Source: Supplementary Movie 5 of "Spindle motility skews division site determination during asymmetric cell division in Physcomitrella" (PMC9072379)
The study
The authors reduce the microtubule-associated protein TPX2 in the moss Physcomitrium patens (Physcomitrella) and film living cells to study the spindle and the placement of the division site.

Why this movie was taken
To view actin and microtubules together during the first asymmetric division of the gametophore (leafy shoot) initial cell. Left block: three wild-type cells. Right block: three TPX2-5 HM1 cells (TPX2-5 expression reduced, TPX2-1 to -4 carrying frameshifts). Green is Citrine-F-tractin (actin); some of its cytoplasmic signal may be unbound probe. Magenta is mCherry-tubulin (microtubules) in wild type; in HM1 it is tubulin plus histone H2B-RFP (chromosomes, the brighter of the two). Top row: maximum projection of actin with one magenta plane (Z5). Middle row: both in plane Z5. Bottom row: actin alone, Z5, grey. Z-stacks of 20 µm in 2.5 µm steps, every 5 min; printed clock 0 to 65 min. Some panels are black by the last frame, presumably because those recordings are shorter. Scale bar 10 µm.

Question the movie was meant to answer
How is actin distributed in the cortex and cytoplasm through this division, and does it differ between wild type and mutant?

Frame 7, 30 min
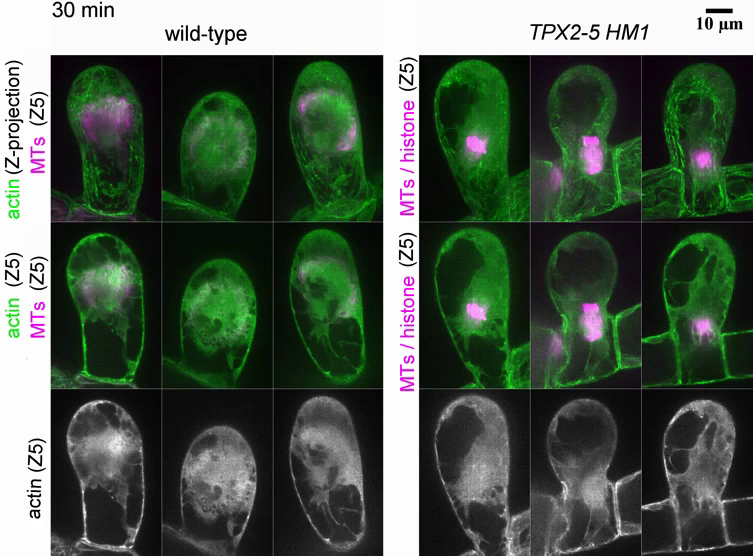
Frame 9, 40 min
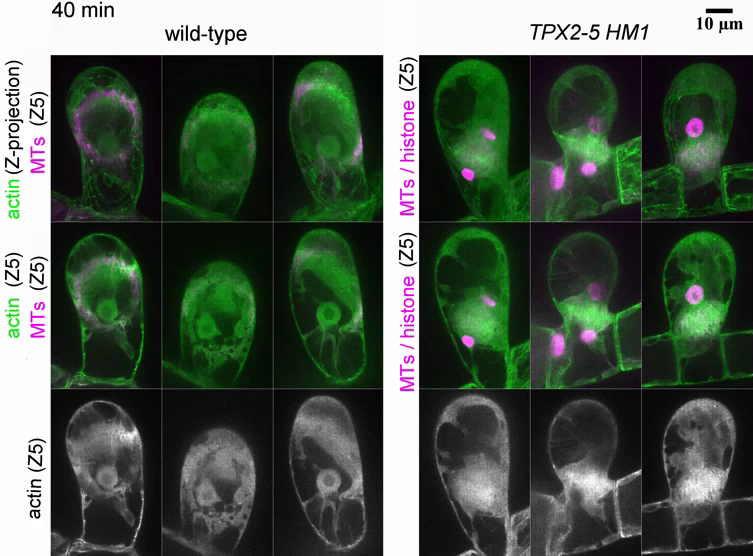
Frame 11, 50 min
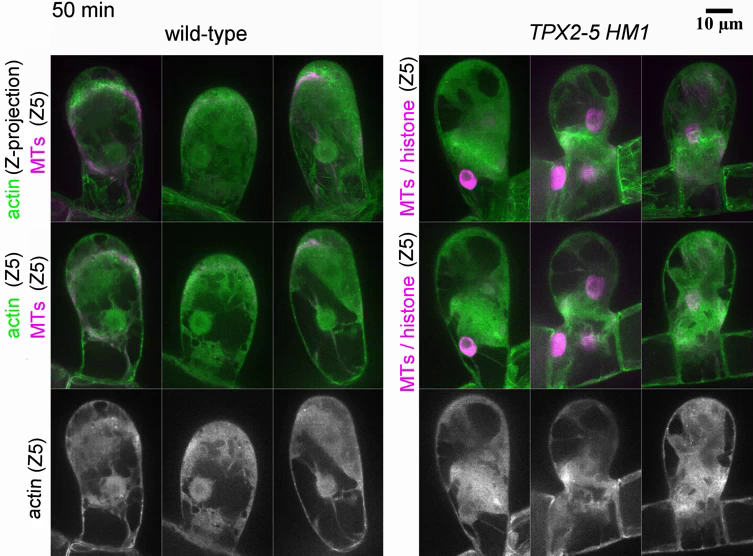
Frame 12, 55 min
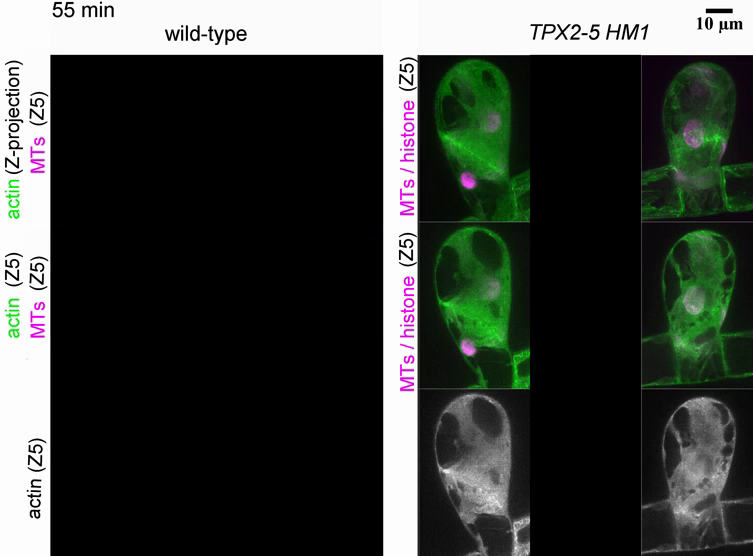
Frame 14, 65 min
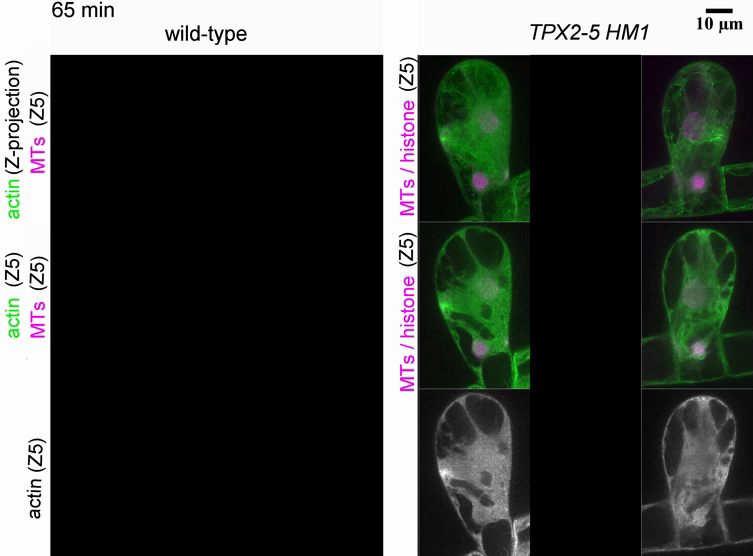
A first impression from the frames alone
After the basal slide, the apical daughter nucleus climbs back to about the height of the mother nucleus. Seen: chromatin in each HM1 cell sinks several µm toward the base. After segregation the apical set moves back up (middle cell from 30-35 min, right from 30-40 min, left from 40-50 min) and stops within roughly 2 µm, by eye, of where the mother nucleus sat at 0 min. In the middle cell it re-enters a dome that is almost all vacuole, crossed only by thin strands. The plate stays low, so its offset from the apical nucleus differs between cells. Inference: a nuclear homing or centring system may survive TPX2 depletion and recover nuclear position after mitosis, although the division site does not recover. The notes describe only the descent. Anaphase elongation alone could account for part of the climb.

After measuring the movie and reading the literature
Mutant daughter nucleus ends near its mother's height
In 3 of 3 filmed moss cells short of TPX2 the chromosomes sink 10-13 µm and the upper daughter nucleus then ends within about 2 µm of its mother's old height, mostly because the two daughters move about 20 µm apart around a division apparatus that stays low, so a homing system is not needed to explain it.

What could not be tested comes first: the movie has 5 min steps and one plane, no drug was added after anaphase, and wild-type apical nuclei cannot be seen. The force that moves the nuclei is therefore unknown.

In TPX2-5 HM1 gametophore initials the spindle slides basally before anaphase and the plate forms low; that is the paper's result. The first reader noticed that the apical daughter nucleus ends near the mother nucleus's old height and suggested surviving homing.

The observation holds in 3 of 3 cells. Chromatin sank 9.8, 10.3 and 13.2 µm, and the apical nuclei ended 1.8 µm above, 2.3 µm above and 0.7 µm below the mother. The one measurable HM1 cell in another movie ends about 1.3 µm below. The match is in height: the left nucleus ends 5.7 µm to the side.

Homing is not supported. The sisters move apart together. Half their final separation, 10.0-11.5 µm, equals 79-99% of the climb from the lowest point, and their midpoint stays 7.7-11 µm below the mother's height. Both sisters could be followed through time in 2 of 3 cells. In 3 of 3 wild-type cells the basal nucleus also travels about 8-14 µm from the spindle centre. The most direct control is in Supplementary Fig. 4e: in 2 of 2 cells whose spindle did not slide, the apical set lies by eye 5-6 µm above the mother nucleus at telophase. A nucleus seeking the mother's height would not do that, though these are early stills. Slide and half-separation are simply of similar length and nearly cancel.

Separation is not everything. In the middle and right cells the apparatus itself rises, by 2-3 µm from sister positions or about 4 µm from the actin-bright phragmoplast; the left cell shows no rise. In the right cell the nucleus then dips 3 µm and recovers, and the dip begins while the phragmoplast stays at about 93-97 px. The Movie 3 cell dips and recovers by 3-4 µm with microtubule bundles reaching from the tip. That is 2 of 4 cells, and focal change is not excluded. KCH-dependent nuclear positioning is already cited for moss (PMC8298521).

The paper prints the returned nucleus in Figs 5a and 6a without comment and stops tracking at anaphase onset; I found nothing on it in the text or supplements read.

Verdict: real positions, mostly ordinary chromosome separation from a displaced spindle (about 0.8). Deciding test: 3D tracks of both sisters at 1 min in HM1 and wild type with one histone marker.

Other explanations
1. Homing to the mother's position (first reader). For: height match in 3/3 cells and the Movie 3 cell. Against: midpoint never returns; left nucleus ends 5.7 µm to the side; sister moves out equally; 2/2 non-sliding cells of Supplementary Fig. 4e overshoot the mother's height. Main cause: about 0.05.
2. Small late repositioning in the apical daughter, added to segregation. For: right cell 70.4 to 78.5 to 69.7 px (3 µm down, 3.4 up) while the actin-bright phragmoplast zone stays at about 93-97 px at 40-50 min; Movie 3 cell 237 to 266 to 232 px (3.2 down, 3.7 up) with microtubule bundles from tip to nucleus. Against: left cell flat from 50 min; middle cell shows none; focal change possible (Movie 3 shows best plane); ring fits weak at 65-75 min. Seen in 2 of 4 cells. Real minor component: about 0.4.
3. Upward relaxation of the whole apparatus at anaphase, for example when the actin pull ends. For: rise of 2-4 µm in 2 of 3 cells. Against: none in the left cell; cause untested; the phragmoplast proxy is biased by up to 5 px. Minor contributor: about 0.3.
4. Drift, growth or focus. Walls stable where registered, tip rise at most 1.9 µm. Under 0.03 as main cause.
5. Centring in the large apical daughter: by eye nuclei sit several µm below its middle. Not reached in the movie.

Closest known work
PMC9072379 (source, opened): same cells and images; nearest paper. It describes the slide and low plate, not the final height of the apical nucleus. Left over as new: only the measurement that the final height matches, and the unproven late dip and recovery.
PMC7961494 (opened at keywords): moss division review; ROP-dependent nuclear movement before branching division and the TPX2 spindle result as a preprint. Same organism; pre-mitotic, no return.
PMC8298521 (opened at keywords): says KCH kinesins mediate nuclear positioning in moss, citing Yamada and Goshima 2018 (not found by search, not opened). No spindle slide.
PMC3982112 (opened at keywords): plant nuclear movement; returned passages concern pollen.
PMC3472504 (opened at keywords): moss kinesin family; pre-mitotic migration suggested.
PMC6959978 (abstract only): telophase correction of division orientation in mouse epidermis.
PMC5071606 (abstract only): centring forces on the C. elegans metaphase spindle.

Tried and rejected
Homing as main cause: rejected on the low midpoint, the lateral miss in the left cell and the overshoot in non-sliding cells. A fully static apparatus: rejected in 2 of 3 cells. Phragmoplast zone as a midpoint proxy: usable in the actin channel at 35-50 min in the left cell, 35-45 in the middle, 35-50 in the right; the magenta version is contaminated by chromatin, and the Movie 3 version shifts with threshold (279-294 at 50 min), so neither was used. Wild-type apical nuclei in Movie 5, GH and 1-4Δ apical nuclei in Movie 3: not visible. LatA cell: not measured. Phase-correlation registration: used only where it locked. Searches for nuclear return after spindle displacement found none, titles and abstracts in open PMC only.

